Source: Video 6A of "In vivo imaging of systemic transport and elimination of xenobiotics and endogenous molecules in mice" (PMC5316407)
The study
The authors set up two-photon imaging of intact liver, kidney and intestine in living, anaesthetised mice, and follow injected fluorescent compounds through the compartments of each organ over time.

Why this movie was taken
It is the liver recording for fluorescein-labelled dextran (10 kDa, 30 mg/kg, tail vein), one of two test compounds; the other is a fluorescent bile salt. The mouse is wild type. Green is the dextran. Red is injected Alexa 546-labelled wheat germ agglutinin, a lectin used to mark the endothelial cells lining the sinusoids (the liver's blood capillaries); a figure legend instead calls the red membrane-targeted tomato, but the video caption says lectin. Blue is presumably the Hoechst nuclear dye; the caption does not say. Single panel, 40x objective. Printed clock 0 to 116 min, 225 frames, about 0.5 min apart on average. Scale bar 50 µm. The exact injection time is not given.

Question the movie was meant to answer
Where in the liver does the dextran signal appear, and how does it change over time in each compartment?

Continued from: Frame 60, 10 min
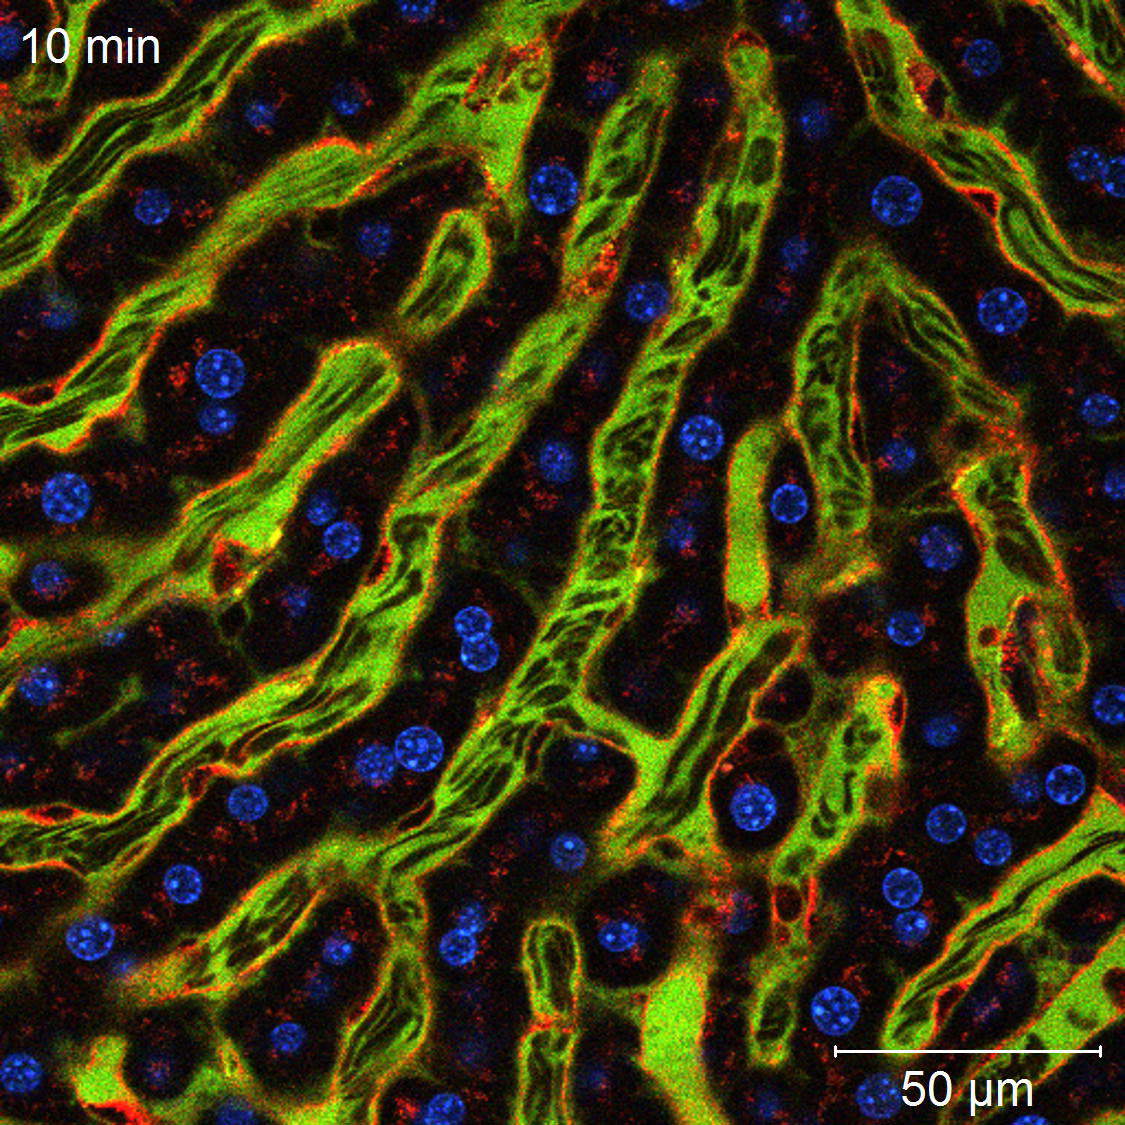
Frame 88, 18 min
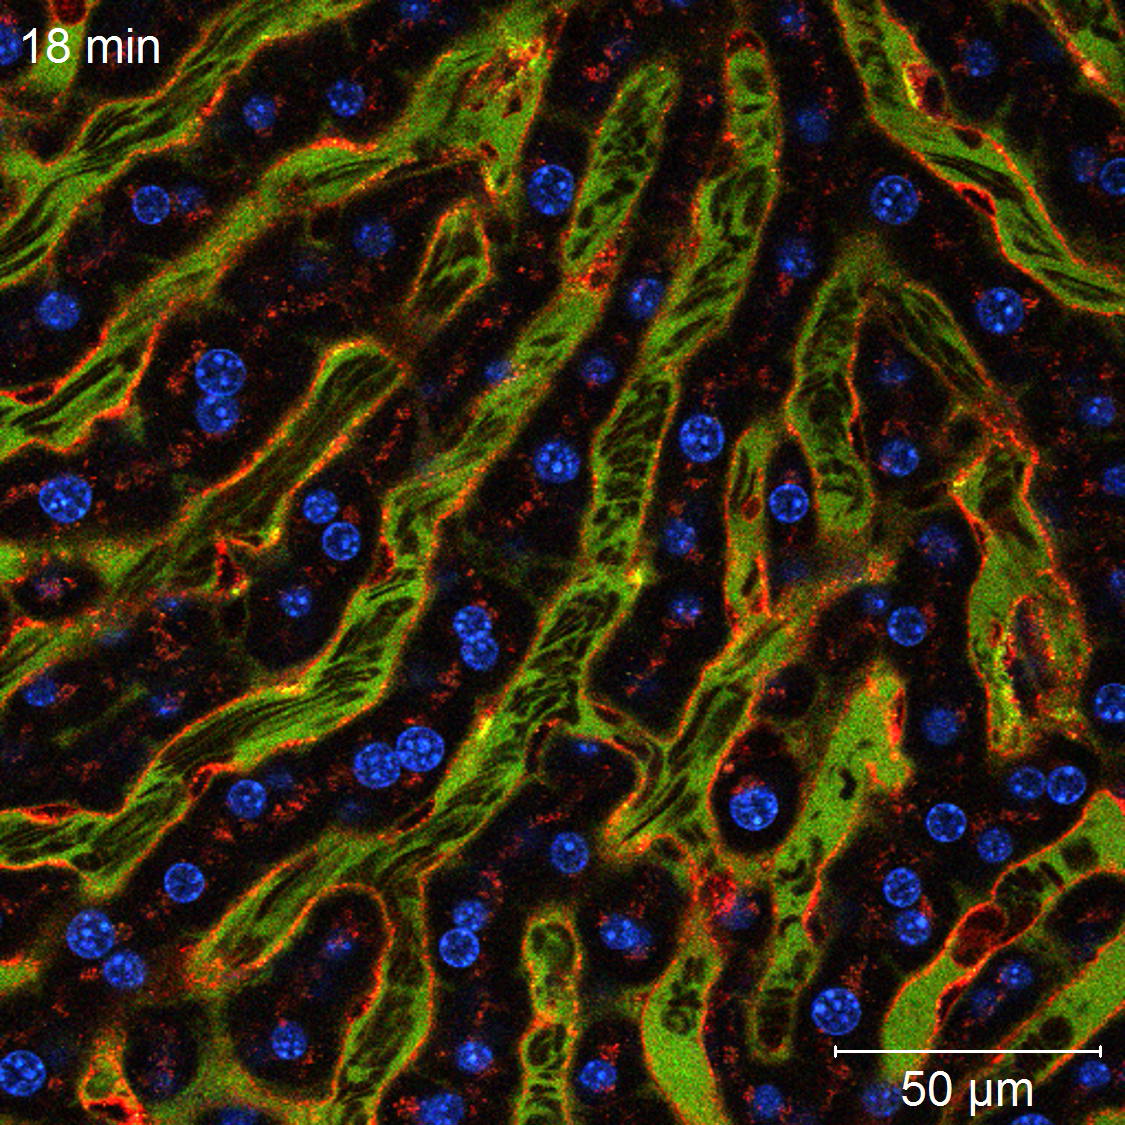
The plasma dextran pool keeps shrinking: by 18 min even cell-free plasma has lost about a third of the signal it had at 10 min, while lectin and nuclei stay bright. The fall is smooth and continues the decline that began after 4 min. Renal filtration probably drives it; bleaching is less likely in continually renewed plasma. Fine strands between hepatocytes dim too, as expected if the space of Disse exchanges freely with blood. Meanwhile, puncta in the lectin channel cover about 40% more of the hepatocyte plates and, from about 14 min, carry slightly more dextran signal for the same lectin brightness. Some hepatocyte vesicles may thus be taking up dextran, though changing autofluorescence could contribute. No canalicular network appears.

The lectin-rimmed body that had stayed at the mouth of the narrow branch slides about 20 µm along it between 10 and 11 min and lodges at the branch's visible end, where erythrocytes pack behind it until at least 14 min. In the lower-right sinusoid another lectin-rich cell creeps about 14 µm between 12 and 15 min, at 4–5 µm/min, then stops. A second joins it by 17 min, with erythrocytes packed on one side and cell-free plasma on the other. Both are probably leukocytes that partly plug the vessel.

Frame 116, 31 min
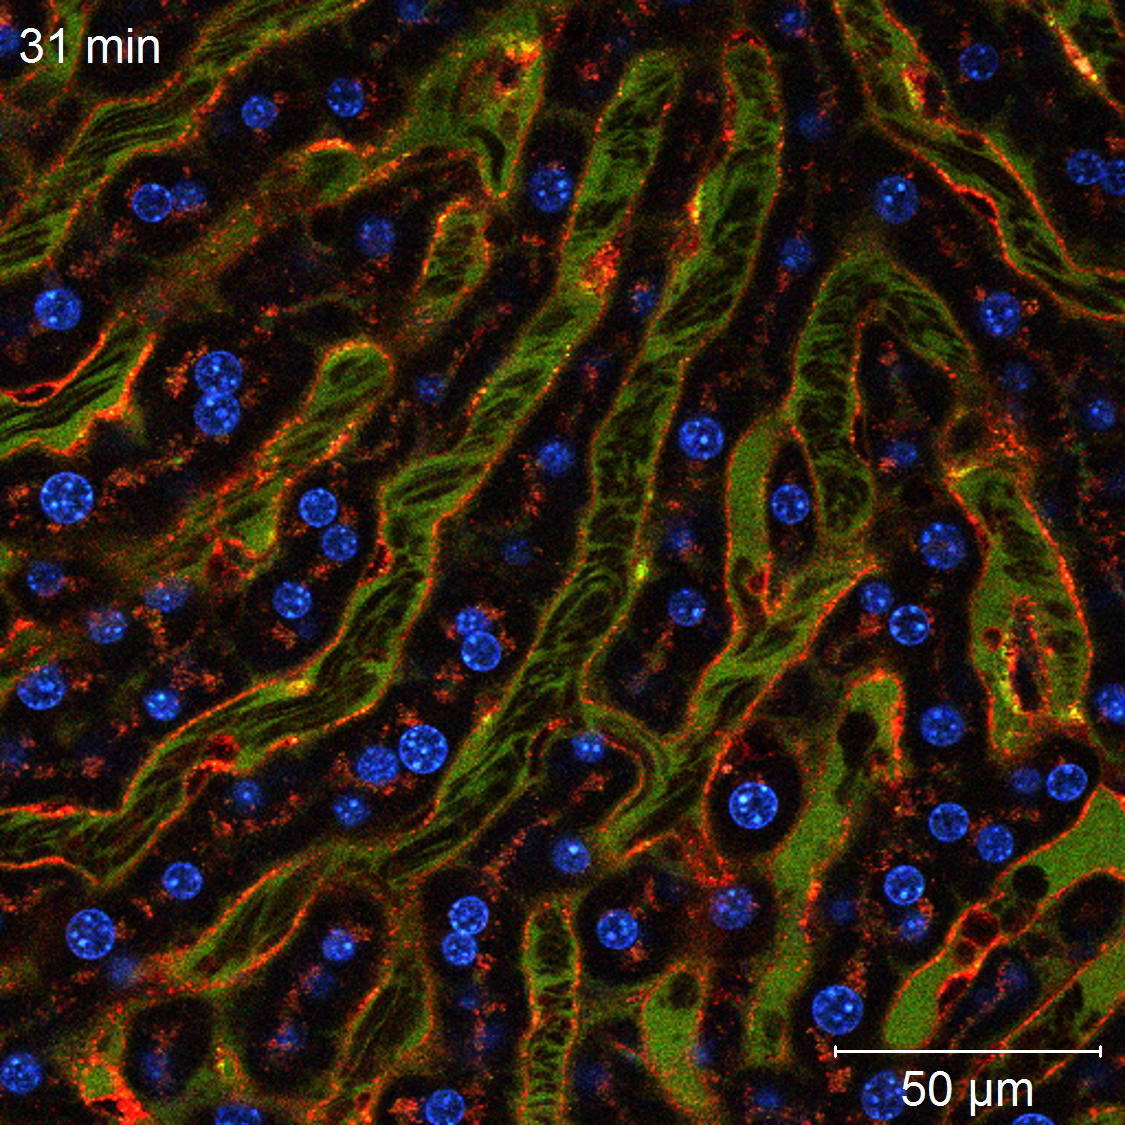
Plasma dextran keeps leaving the liver's blood. Between 18 and 31 min every sinusoid dims further, cell-free plasma by about another third, in a gradual decline without a sudden drop. Renal filtration remains the probable main cause.

Hepatocytes now seem to hold some of the tracer in vesicles. The granular rows away from the sinusoids cover about half as much area again as at 18 min, and their dextran signal rises by more than a third at matched lectin brightness while plasma fades, so plasma haze cannot explain it. Endocytosis into pericanalicular endosomes or lysosomes fits, although growing autofluorescence could contribute. No canalicular network appears.

As plasma fades, spots rich in both dextran and lectin stand out more along the sinusoid walls, most clearly around the island in the right-hand sinusoid. They may mark endothelial or Kupffer cells retaining endocytosed dextran, as these cells are known scavengers of circulating macromolecules (PMC8542980).

The sinusoid left of the encircled hepatocyte and its cross-link become almost cell-free at 22–23 min, then carry streaming erythrocytes again within about a minute. By contrast, the lower-right lodgement persists and now includes several lectin-rimmed round bodies, probably leukocytes, so some plugs last many minutes.

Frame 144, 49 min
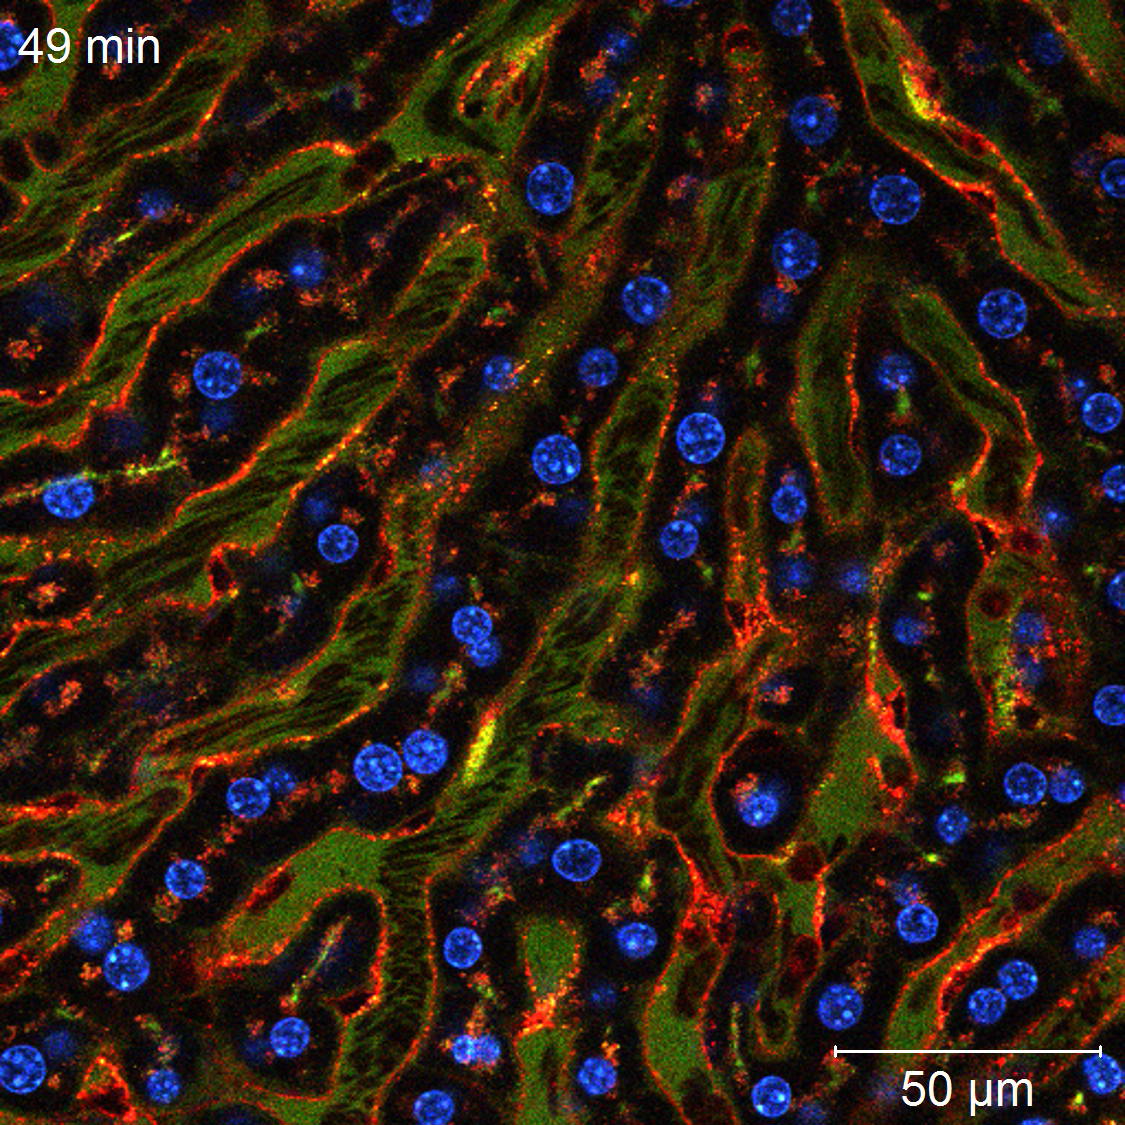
The liver now shows dextran signal in the position of bile canaliculi. The first faint traces appear at about 35 min, rods are plain by 41 min, and by 49 min short, dextran-rich rods and strands run within the hepatocyte plates, along the granular rows and away from sinusoids, already brighter than plasma. Because plasma peaked long before, the delay favours slow transfer over immediate leakage between cells. The granular rows gained dextran signal before these strands and keep gaining it, an order that fits endocytosis followed by vesicular transcytosis or lysosomal discharge. Fluorescein freed from dextran and secreted by transporters could also contribute. A matched plane at 31 min lacked strands and several sites brighten in parallel, so depth alone is an unlikely explanation. Hepatocyte cytoplasm between the granules stays dark.

Plasma dextran declines further, but slowly. Wall spots rich in dextran and lectin have brightened, notably an elongated body along the central sinusoid, strengthening the case for endocytosis by endothelial or Kupffer cells.

The lower-right cell cluster loosens at about 34 min and is gone from its place by 36 min, so that lodgement was probably temporary too, although focus shifted as well.

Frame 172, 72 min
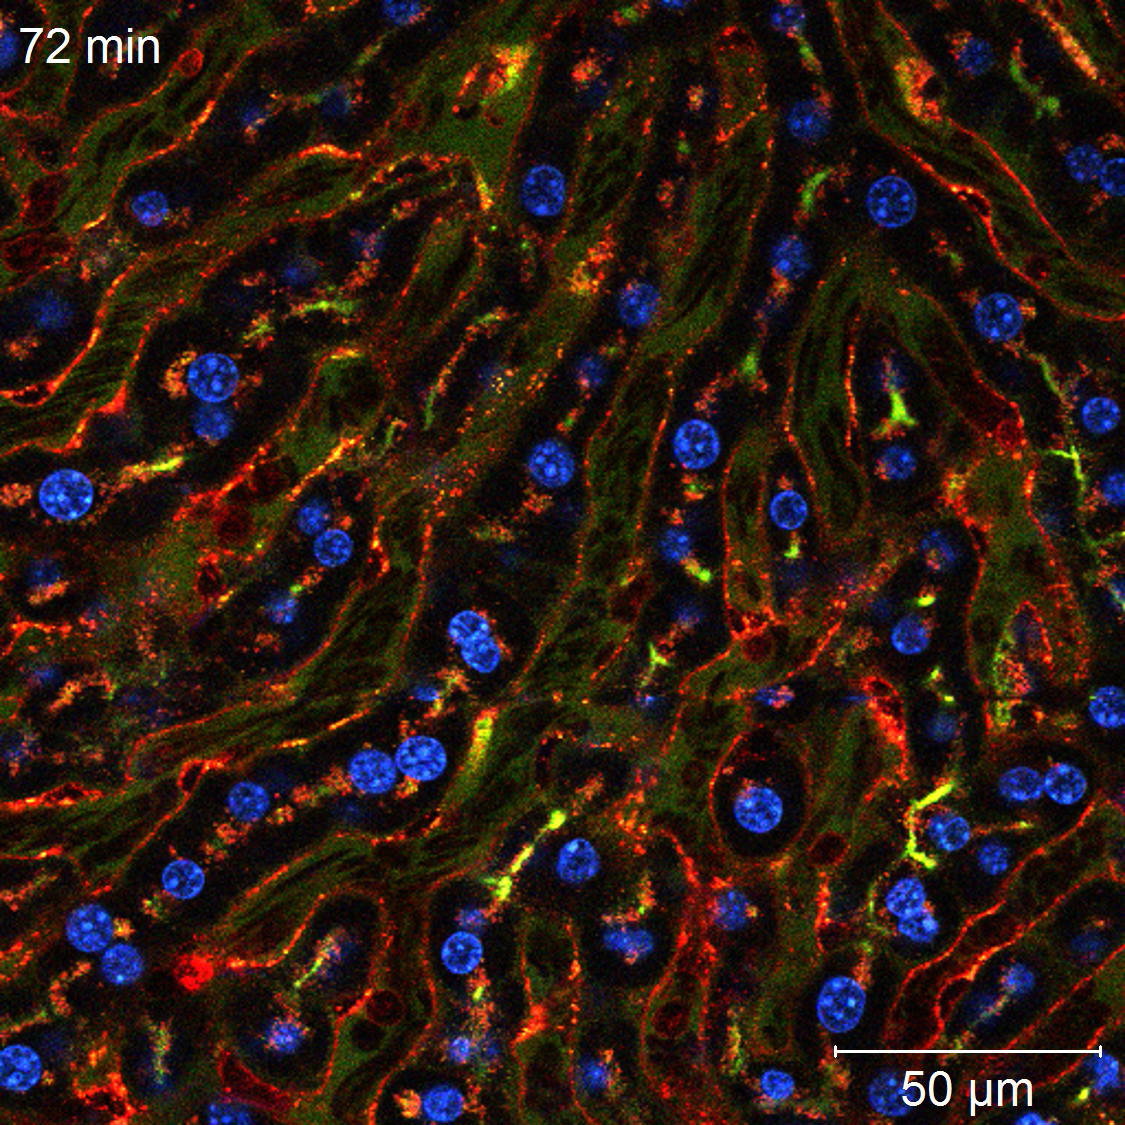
Dextran-derived signal is now accumulating in bile canaliculi while plasma dextran keeps falling. The short strands of 49 min have become brighter, longer and in places forked, running between hepatocytes away from the sinusoids. To the right of the encircled hepatocyte, separate pieces brighten from 53 min and form a branched segment by about 64 min, while neighbouring nuclei stay in view, so depth alone is unlikely. The branching shape favours canalicular lumens over lysosomes, which probably make up the adjacent granular rows.

These strands outshine plasma ever more clearly, so simple equilibration by leakage between cells is a poor explanation. Slow transcytosis fits, perhaps with concentration in bile, but secretion of freed fluorescein remains possible. Dextran signal in the granular rows levels off at about twice its starting value while the canaliculi go on brightening, as expected if vesicles near the canaliculus pass cargo on, although no single vesicle is followed into a lumen.

Wall spots beside the central sinusoid and right-hand island persist, consistent with endocytic retention. Lectin-rimmed round cells, probably leukocytes, are still seen in several sinusoids, yet shifting erythrocyte shadows show continued perfusion.

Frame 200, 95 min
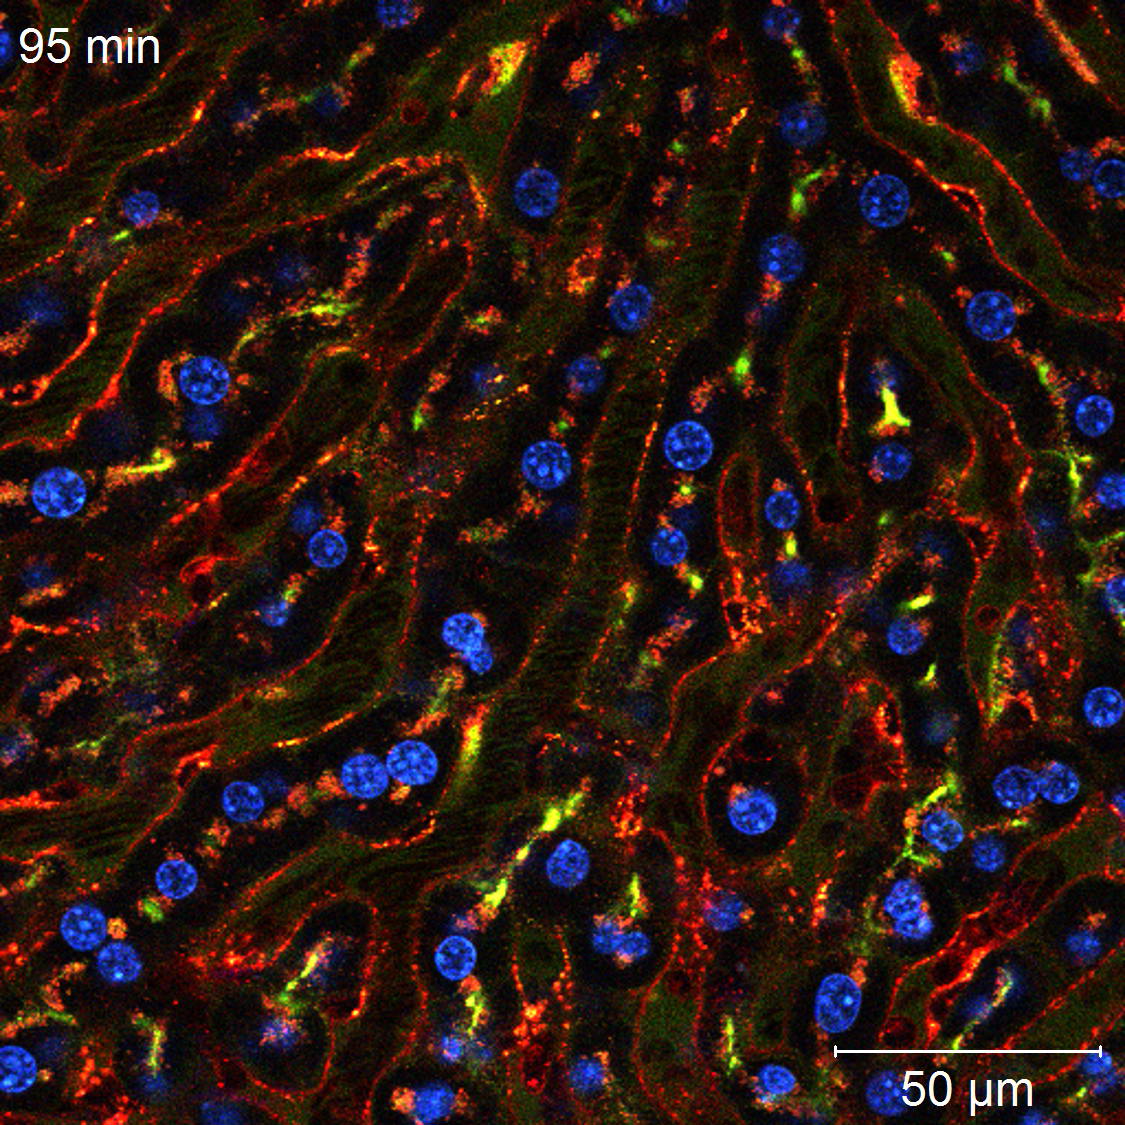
The liver keeps delivering dextran-derived signal to bile canaliculi while the remaining plasma pool slowly drains. The Y-shaped canaliculus inside the arch of the right-hand sinusoid brightens up to about 91 min, and strands near the right edge join into a longer branch. Both weaken by 95 min as the plane shifts, so canalicular emptying cannot be inferred. Hepatocyte cytoplasm stays dark, which leaves slow transcytosis and secretion of freed fluorescein both possible. Dextran- and lectin-rich wall bodies outlast the fading plasma, consistent with endocytic retention.

A strongly lectin-marked cell appears in the right-hand sinusoid by 76 min and, if it is the same cell throughout, moves about 40 µm along the arch by 88 min. At 3–4 µm/min, this is far slower than flowing blood and suggests a crawling leukocyte. Fine cross-striations now fill the central sinusoids, probably erythrocytes streaming past quickly during the scan, so perfusion remains good.

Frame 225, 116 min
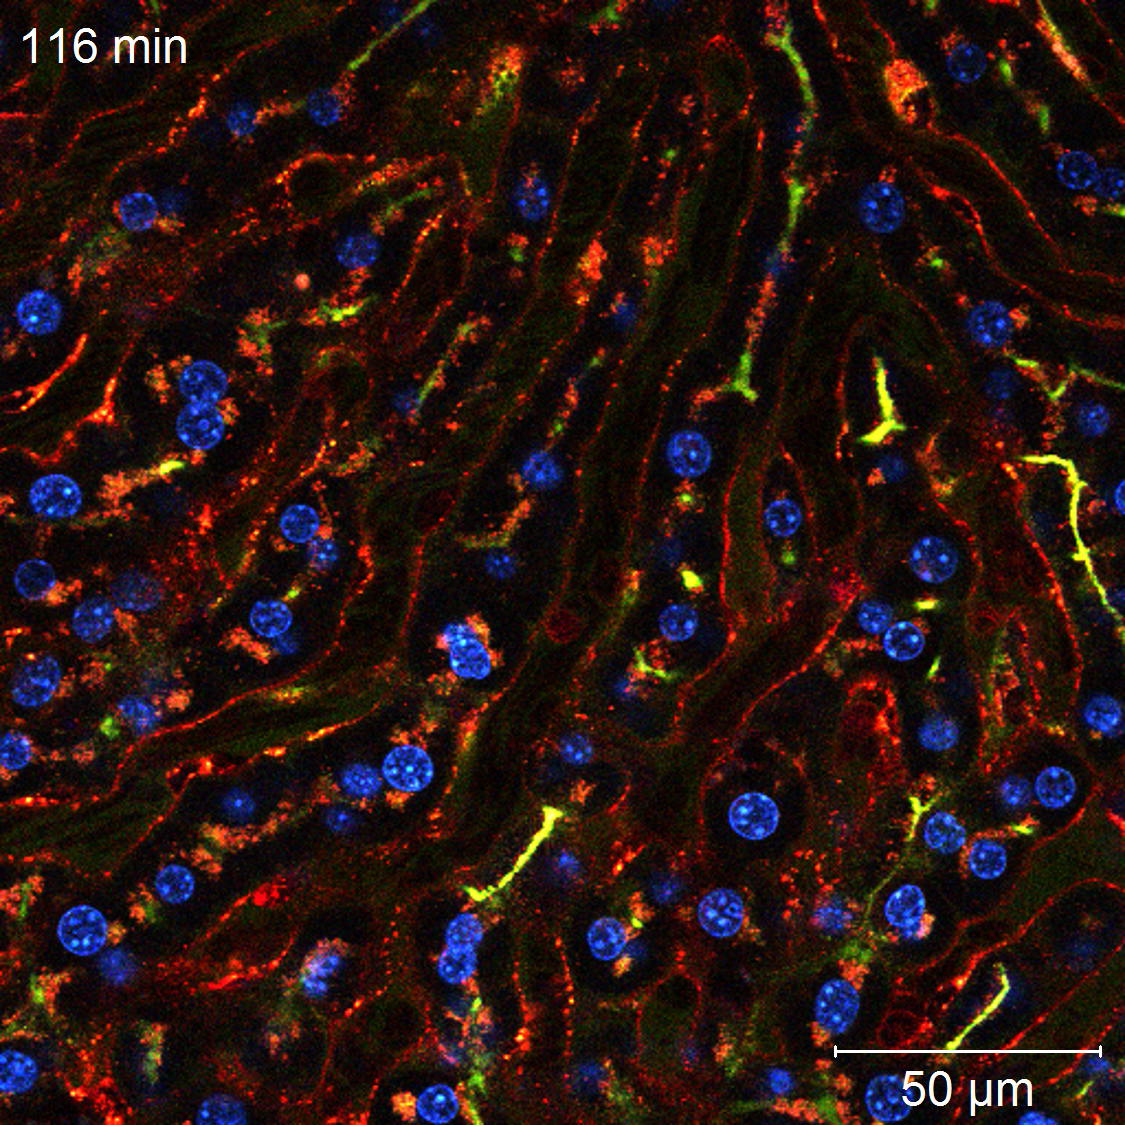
The liver ends the recording with dextran-derived signal concentrated in bile canaliculi and only a faint pool left in plasma. Near the right edge, strands seen as fragments at 95 min become one bright canaliculus nearly 40 µm long, spanning more than one hepatocyte. Along the upper plate, pieces line up over about 70 µm with a granular gap, as expected of a shared bile channel. Focus shifts reveal part of this length, since nuclei and strands change together at 109 min and partly revert at 113 min. The Y-shaped canaliculus stays bright, so its weakening at 95 min was not emptying.

Hepatocyte cytoplasm still lacks clear diffuse signal, and the granular rows flanking canaliculi, probably lysosomes, keep most of the dextran signal they gained. Slow transcytosis remains plausible, but fluorescence cannot distinguish intact dextran from freed fluorescein. The wall body along the central sinusoid fades from view, probably through focus, while others persist. Overall, dextran filled plasma and probably the space of Disse within a minute or so, peaked near 4 min, entered granules near the canaliculi from about 14 to 18 min, and gave canalicular signal from about 35 min, as plasma declined.

